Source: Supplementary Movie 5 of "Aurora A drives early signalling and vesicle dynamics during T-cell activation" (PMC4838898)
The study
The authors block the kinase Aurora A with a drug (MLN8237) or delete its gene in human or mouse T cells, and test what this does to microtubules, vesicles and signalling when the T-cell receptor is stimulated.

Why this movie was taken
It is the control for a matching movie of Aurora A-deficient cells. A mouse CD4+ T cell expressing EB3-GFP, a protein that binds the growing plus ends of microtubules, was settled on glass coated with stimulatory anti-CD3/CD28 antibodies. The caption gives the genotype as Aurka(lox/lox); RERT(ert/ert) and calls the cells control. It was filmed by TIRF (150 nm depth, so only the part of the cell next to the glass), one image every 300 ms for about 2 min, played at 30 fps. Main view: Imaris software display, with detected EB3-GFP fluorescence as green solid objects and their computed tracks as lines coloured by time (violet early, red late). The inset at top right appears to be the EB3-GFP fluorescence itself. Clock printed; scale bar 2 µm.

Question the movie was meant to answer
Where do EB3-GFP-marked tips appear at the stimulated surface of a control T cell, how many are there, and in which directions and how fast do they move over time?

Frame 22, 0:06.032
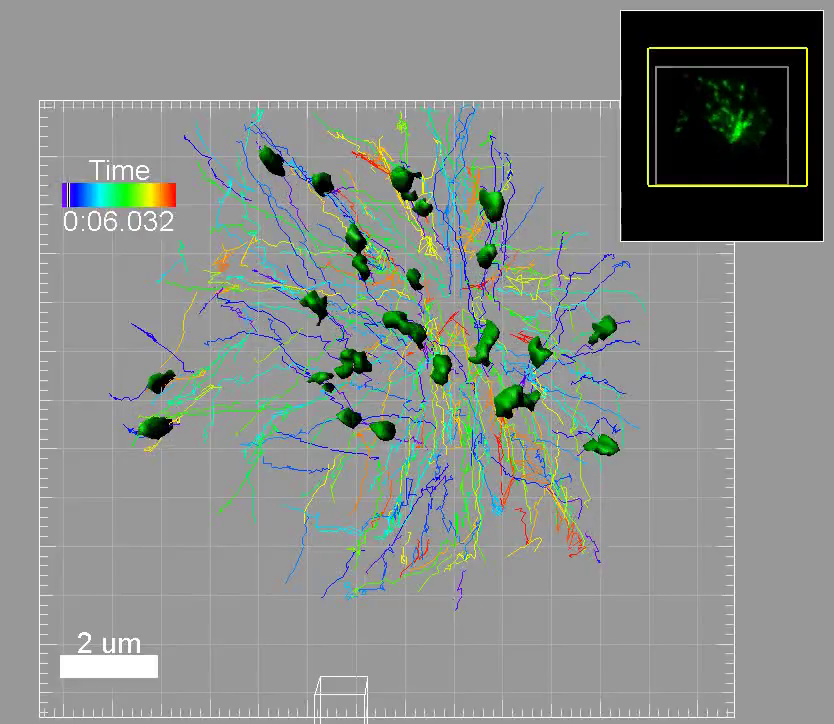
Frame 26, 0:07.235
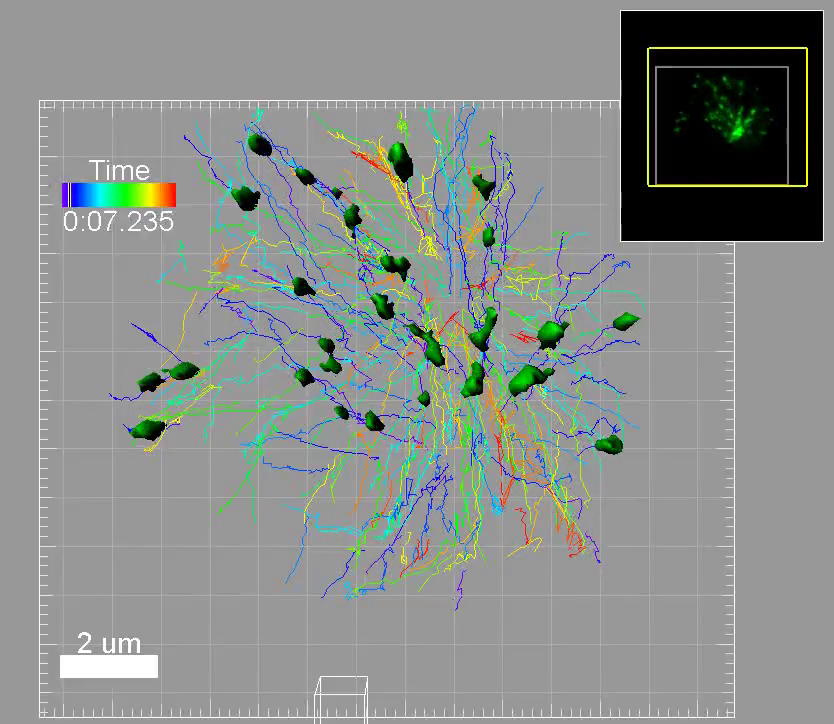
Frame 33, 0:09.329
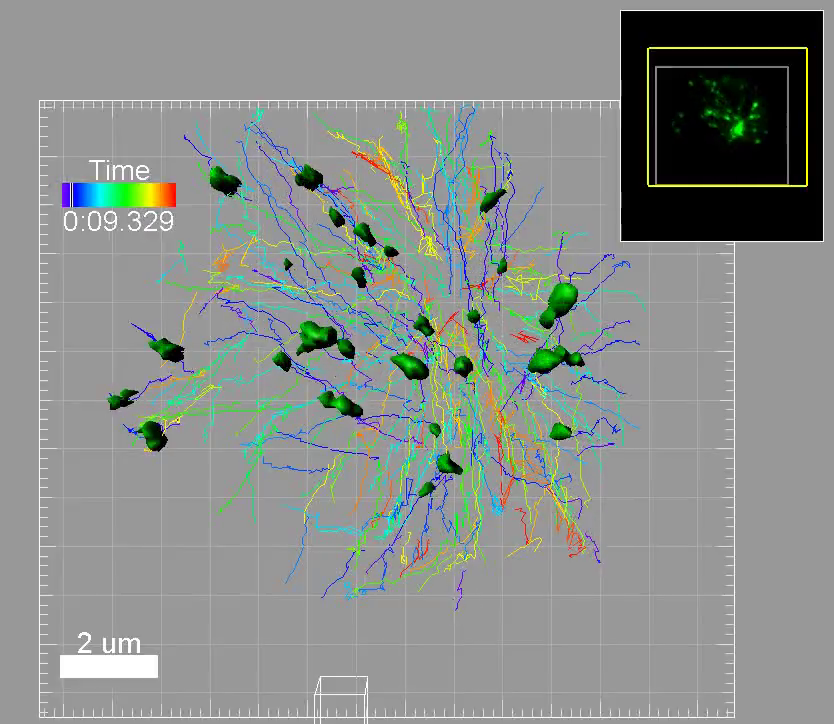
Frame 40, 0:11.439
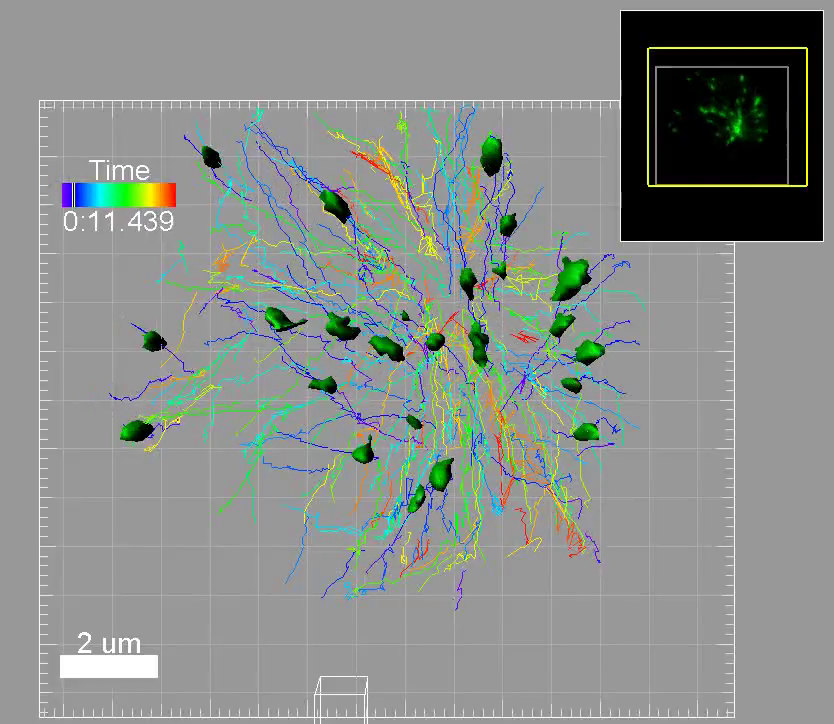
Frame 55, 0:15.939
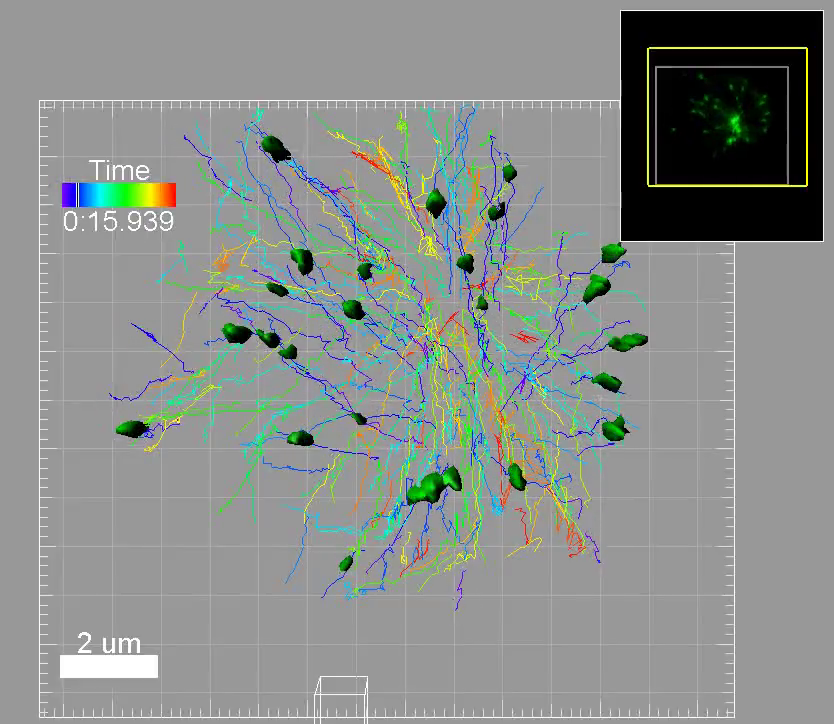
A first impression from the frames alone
The fast and slow sides may reflect the whole array being carried with the hub. Seen: between about 0:12 and 0:16 the hub moves roughly 0.8 µm. In the same interval, ends on long open paths make 0.27–0.46 µm/s, while five ends on the side the hub is leaving make mostly 0.14–0.22 µm/s. Inference: if microtubules are dragged with the hub at about 0.2 µm/s, ends ahead of it look faster and ends behind look slower on the glass, with no change in polymerization. This fits the later normal speed on the slow side, which the notes ascribed to local drag. Against it, some ends already reached 0.4 µm/s by 0:11.4. Transport of the array is not directly visible.

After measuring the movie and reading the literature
Microtubule tips run faster ahead of hub
In the one T cell where it could be measured, growing microtubule tips moved about three times faster ahead of the moving central hub than behind it, as if the microtubules slide lengthwise with the hub, but the tips showed no clear sideways shift.

This rests on one control cell. No lattice or centrosome marker exists in these movies, so microtubule sliding could not be tested, and none of three other movies repeated the result.

A T cell settled on stimulatory glass spreads a radial array of microtubules from a bright hub, probably the centrosome. Here the hub wanders about 4 µm in two minutes. The first reader suggested that fast and slow sides arise because the array is carried with it. I tracked the hub in the fluorescence inset and 325 ends in the main view.

In the named interval, ends toward the hub's heading mostly made 0.25-0.43 µm/s and the five at the right margin 0.11-0.18. But the hub moved 0.64 µm, not 0.8, and the five lie beside its path. Only three tracked ends were well behind, making 0.02-0.21 µm/s.

Over the whole movie, beyond 2 µm, outward speed equals 0.19 µm/s plus 0.82 times the hub's velocity along that radius (CI 0.70-0.93). Time-shifted controls span -0.22 to 0.16, and distance does not weaken it. While the hub moves, medians are 0.10 behind, 0.20 beside and 0.31 µm/s ahead; while it is still, 0.19, 0.16 and 0.22. The slope is positive in 8 of 8 time blocks, including after the hub turned back, and survives correction for fixed sides.

Bodily carriage fails: the sideways slope is 0.03 (-0.10 to 0.14), which also argues against stage drift. Microtubules may slide lengthwise while held sideways. The sideways result is softer in places: 0.20, without an interval, in two of eight blocks.

Against the reading: hub velocity explains only about 30% of the variance; the within-track slope is 0.43; a hub located from converging paths gives 0.15-0.34. Movie 3 gives about zero with a nearly still hub, Movie 6 gives 0.01-0.38 with a poorly located one, and Movie 4 could not be tracked. At face value Movie 3 and two Movie 6 fits exclude 0.8; that this is low power is my inference. Direction-dependent growth remains possible, and the movie does not say whether hub or motors drive.

The paper's text passages and Figure 3 give mean speeds (0.190 µm/s for control, my intercept) and counts, not direction or hub motion; Supplementary Fig. 2 was checked by legend only. A model of killer T cells already assumes lengthwise sliding that moves the centrosome, and frog-egg asters show transport added to growth. What is left as new is the measured relation, in one cell.

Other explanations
1. Stage drift or whole-cell movement. Against: tips would shift sideways equally; sideways slope 0.03, upper CI 0.14. About 2%.
2. Fixed fast and slow sides (local drag, margin crowding, actin flow). For: within-track slope weaker, two low octants. Against: octant fixed effects leave 0.80; slope persists after hub reversal. About 7%.
3. Polymerization itself faster ahead and slower behind, no sliding. For: no lattice marker. Against: it would have to match hub velocity nearly one-to-one at all distances. About 11%.
4. Hub-measurement artefact: the bright patch shifts toward emerging comets. For: the convergence hub gives only 0.15-0.34. Against: that hub has rms disagreement 0.43-0.58 µm with the fluorescence hub, which would lower a slope; effect persists beyond 4 µm from the hub. About 10%.
5. Driver: cortical motors pulling microtubules and so the hub, or a hub dragging them. Not separated. The lag curve is skewed: tip speed relates more to hub velocity 16 frames later (0.49) than 16 frames earlier (0.22), which hints that tips lead, but the skew was not tested.

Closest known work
Nearest: PMC2603019 (opened), a mechanical model of T-killer cells in which cortical force along microtubules, toward the plus end, slides them and makes the centrosome oscillate. Same: lengthwise sliding coupled to a wandering centrosome. Differs: simulation; no tip speeds by direction in the passages read. Left as new: the measured speed-versus-direction relation and near-zero sideways slope, in one cell.
PMC7759381 (opened): frog-egg extract asters; outward tubulin-speckle sliding adds to polymerization, leading edge about 20% slower. Differs: gel-like co-movement, extract.
PMC7817182 (opened): T-cell EB3 growth rates, some sliding at the periphery; no hub-motion correction in passages read.
PMC6261991 (opened): dynein and CLIP-170 comet speeds in T cells; no angle analysis in passages read.
PMC8966475 (opened): EB3 tip speeds on anti-CD3 as one distribution.

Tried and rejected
Five slow ends as lying behind the hub: rejected. Rigid carriage of the whole array: rejected; sideways slope far below 1. Convergence hub: slope 0.15 (0.09-0.24) and 0.34 (0.22-0.48); counts against, though that hub is noisy. Hub frame: radial SD falls only from 0.116 to 0.098 µm/s; sideways SD rises from 0.084 to 0.111. Movies 3, 4 and 6: no repeat. First batch over the other movies returned no output and a first load of Movie 4 failed; both were redone.

